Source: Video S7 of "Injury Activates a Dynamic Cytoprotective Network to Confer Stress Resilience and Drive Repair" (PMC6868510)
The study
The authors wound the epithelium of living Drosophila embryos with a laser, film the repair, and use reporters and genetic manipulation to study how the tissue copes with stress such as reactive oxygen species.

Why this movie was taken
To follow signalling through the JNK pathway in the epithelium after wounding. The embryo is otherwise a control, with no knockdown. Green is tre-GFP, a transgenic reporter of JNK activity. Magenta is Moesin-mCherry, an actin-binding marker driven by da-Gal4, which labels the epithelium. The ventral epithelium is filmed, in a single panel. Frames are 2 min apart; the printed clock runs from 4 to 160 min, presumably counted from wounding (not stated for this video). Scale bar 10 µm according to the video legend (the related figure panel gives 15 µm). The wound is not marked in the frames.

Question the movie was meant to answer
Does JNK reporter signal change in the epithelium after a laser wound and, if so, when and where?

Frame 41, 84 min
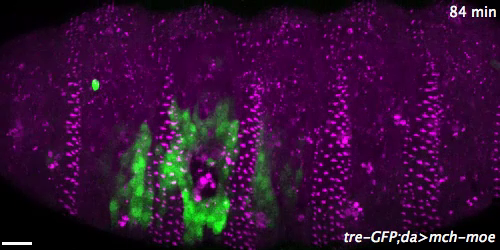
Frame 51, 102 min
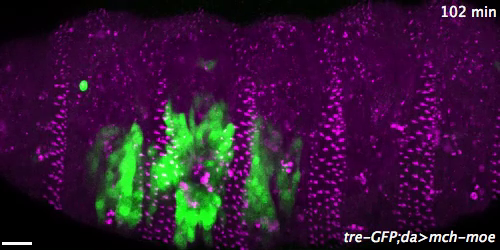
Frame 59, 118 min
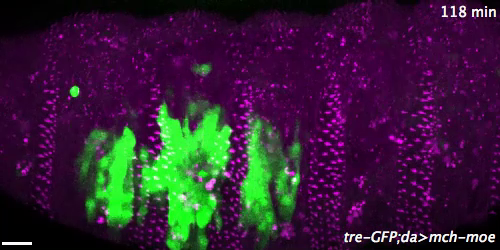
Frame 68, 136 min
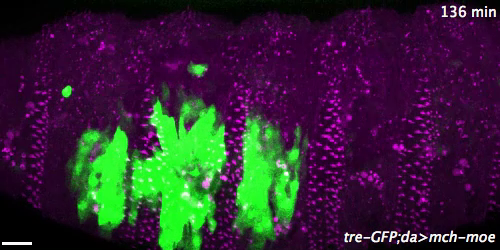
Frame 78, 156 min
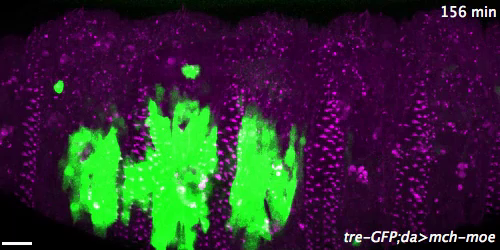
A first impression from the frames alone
Thin files of denticle cells stay reporter-dark between bright cells on both sides. Seen: most of the weaker-side belt stays dark between the collar and the bright smooth strip beyond it. In the other belt, one narrow outer column stays dim between a bright block and a bright strip. Moesin puncta overlap GFP at the margins bordering the weaker-side belt, so its outermost cells may respond and the boundary may not be simply denticle versus smooth. Established: belt rows differ in segment-polarity gene expression, and some are tendon cells. Inference: particular rows may be refractory to JNK activation or to this reporter. If so, the wound would be reading out segmental pre-pattern. The two dark files do not obviously sit at the same row position, which argues against one simple row rule.

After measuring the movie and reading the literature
Some denticle-belt cells barely join the wound response
After a laser wound in one filmed fly embryo, a reporter of the JNK stress pathway stayed weak in parts of both flanking belts of denticle-making cells while smooth cells farther away lit up, so the response did not follow distance from the wound alone.

Two limits come first. Nothing here marks row identity or measures JNK by a second route, so cause is untested. And the filmed sample is one embryo with two flanking belts.

When the ventral skin of a fly embryo is wounded, a JNK reporter is expected to fade with distance. In Video S7 it does not fade smoothly. Green weakens in parts of both flanking denticle belts and is brighter again in smooth cells farther out.

The first reader's observation holds. Across five frames and eight bands, the dark zone fell below half of both flanks in 40 of 40 bands on the left and 39 of 40 on the right. The left zone is a straight file roughly one cell wide, moving with the tissue and traceable to frame 25, before the display clips. The right zone is broader: 117 beside the wound, 10 inside, 190 beyond at frame 51. Moesin puncta stay sharp and the baseline is flat, so focus and pre-existing differences are poor explanations.

The pattern is not a clean row rule. On the left the file matches the second puncta column. Behind it, at wound level, belt cells are lit: 0 of 10 puncta dark at frame 33. Farther to the side, 5 of 9 are dark in the same frame. On the right, column numbering is ambiguous and up to three columns are lit beside the upper wound edge. Row 2 is a tendon row in the embryo, but so is row 5, and left column 5 is bright. I therefore do not claim tendon cells are refractory.

Time also matters. The left file climbs to 115 by the end, while the right gap reaches only 28; a dark line in smooth cuticle filled in. Some dark cells are late rather than unresponsive.

Replication is thin. No opened movie repeats this reporter. A control still, wounded on a belt, has both flanking belts mostly dark with bright smooth cells beyond, although its left flanking belt is partly lit. Other tre-GFP stills look filled in, and gstD-GFP lights belt cells.

Best reading, about 55%: belt cells differ in threshold or strength of this reporter response, and closeness to the wound overrides it. Reporter limitation and delay remain serious rivals.

The paper pictures this in Fig. 6C but describes a spreading wave and plots distance. Larval work described roughly symmetrical JNK gradients. My title-and-abstract searches found no report of row-dependent wound JNK. Phospho-JNK or puckered-lacZ with Stripe and Engrailed in several wounded embryos would decide it.

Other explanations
(These overlap, so they do not sum to 100%.)
(1) Reporter or GFP-production limit in compact belt cells, JNK normal: about 40%; untested. Against as a full account: belt cells beside the wound reach saturation.
(2) Delay rather than refusal: about 40% for the left file (115 by frame 80, partly bleed-through), about 10% for the right gap (28 at frame 80). The smooth gap at x~277 shows delay occurs.
(3) Unequal calcium or coupling upstream: about 15%. For: Fig. 6A at 5 s has two narrow dark lines. Against: most belt cells are calcium-positive, one line lies behind the belt, different embryo and driver.
(4) Random patchiness: about 15%. Against: alignment with columns, 40/40 and 39/40 bands, S4J''. For: the two belts differ, and n is one movie.
(5) Optical, focus, display or compression artefact: about 3%. Against: sharp Moesin, flat baseline, tissue-locked, present before clipping.

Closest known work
Nearest: PMC479041 (Galko and Krasnow 2004; passages opened): puc-lacZ and msn-lacZ rise around larval wounds in large, roughly symmetrical zones, graded from the wound. Same pathway; differs in stage and reporter, and no denticle-row exceptions appear in the passages read. What is left as new: weak tre-GFP in belt cells lying between brighter cells on both sides, in one embryo plus one still.
PMC6868510 (source, opened): same data, JNK wave only.
PMC3248467 (passages opened): striped Src42A.CA blocks other wound reporters cell-autonomously, so stripes can be made refractory artificially; no native row pattern in the passages read.
PMC3918708 (passages opened): row and tendon identities; no wounding in the passages read.
PMC3629559 (passages opened): gap-junction-dependent calcium wave; no row effects in the passages read.
PMC2882433 (not opened, search abstract only): JNK and segment-boundary remodelling in dorsal closure, not wounds.

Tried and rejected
'Denticle dark, smooth bright' rule: rejected (0/10 dark puncta in left columns 3-6 at wound level, frame 33; smooth gap at x~277). Tendon-row rule: not supported (left column 5 lit; right gap too wide). 'Column 2 dark in both belts': withdrawn, right numbering ambiguous. Saturation or compression: rejected (gap present at frames 25-41). Baseline difference: rejected. Discarded: the frame-51 left upper column fit (shear at its limit), half-height widths above 10 px, and weak column peaks at x=141 (frame 41) and x=135 (frame 51) outside the left belt's main columns, which leaves some numbering uncertainty. Not every punctum in the left file is dark: 15 of 18 at y 145-190 and 10 of 14 at y 190-225, summed over five frames; puncta sit at cell edges. The x~277 tracker may have slid late. One count script crashed and was rerun.

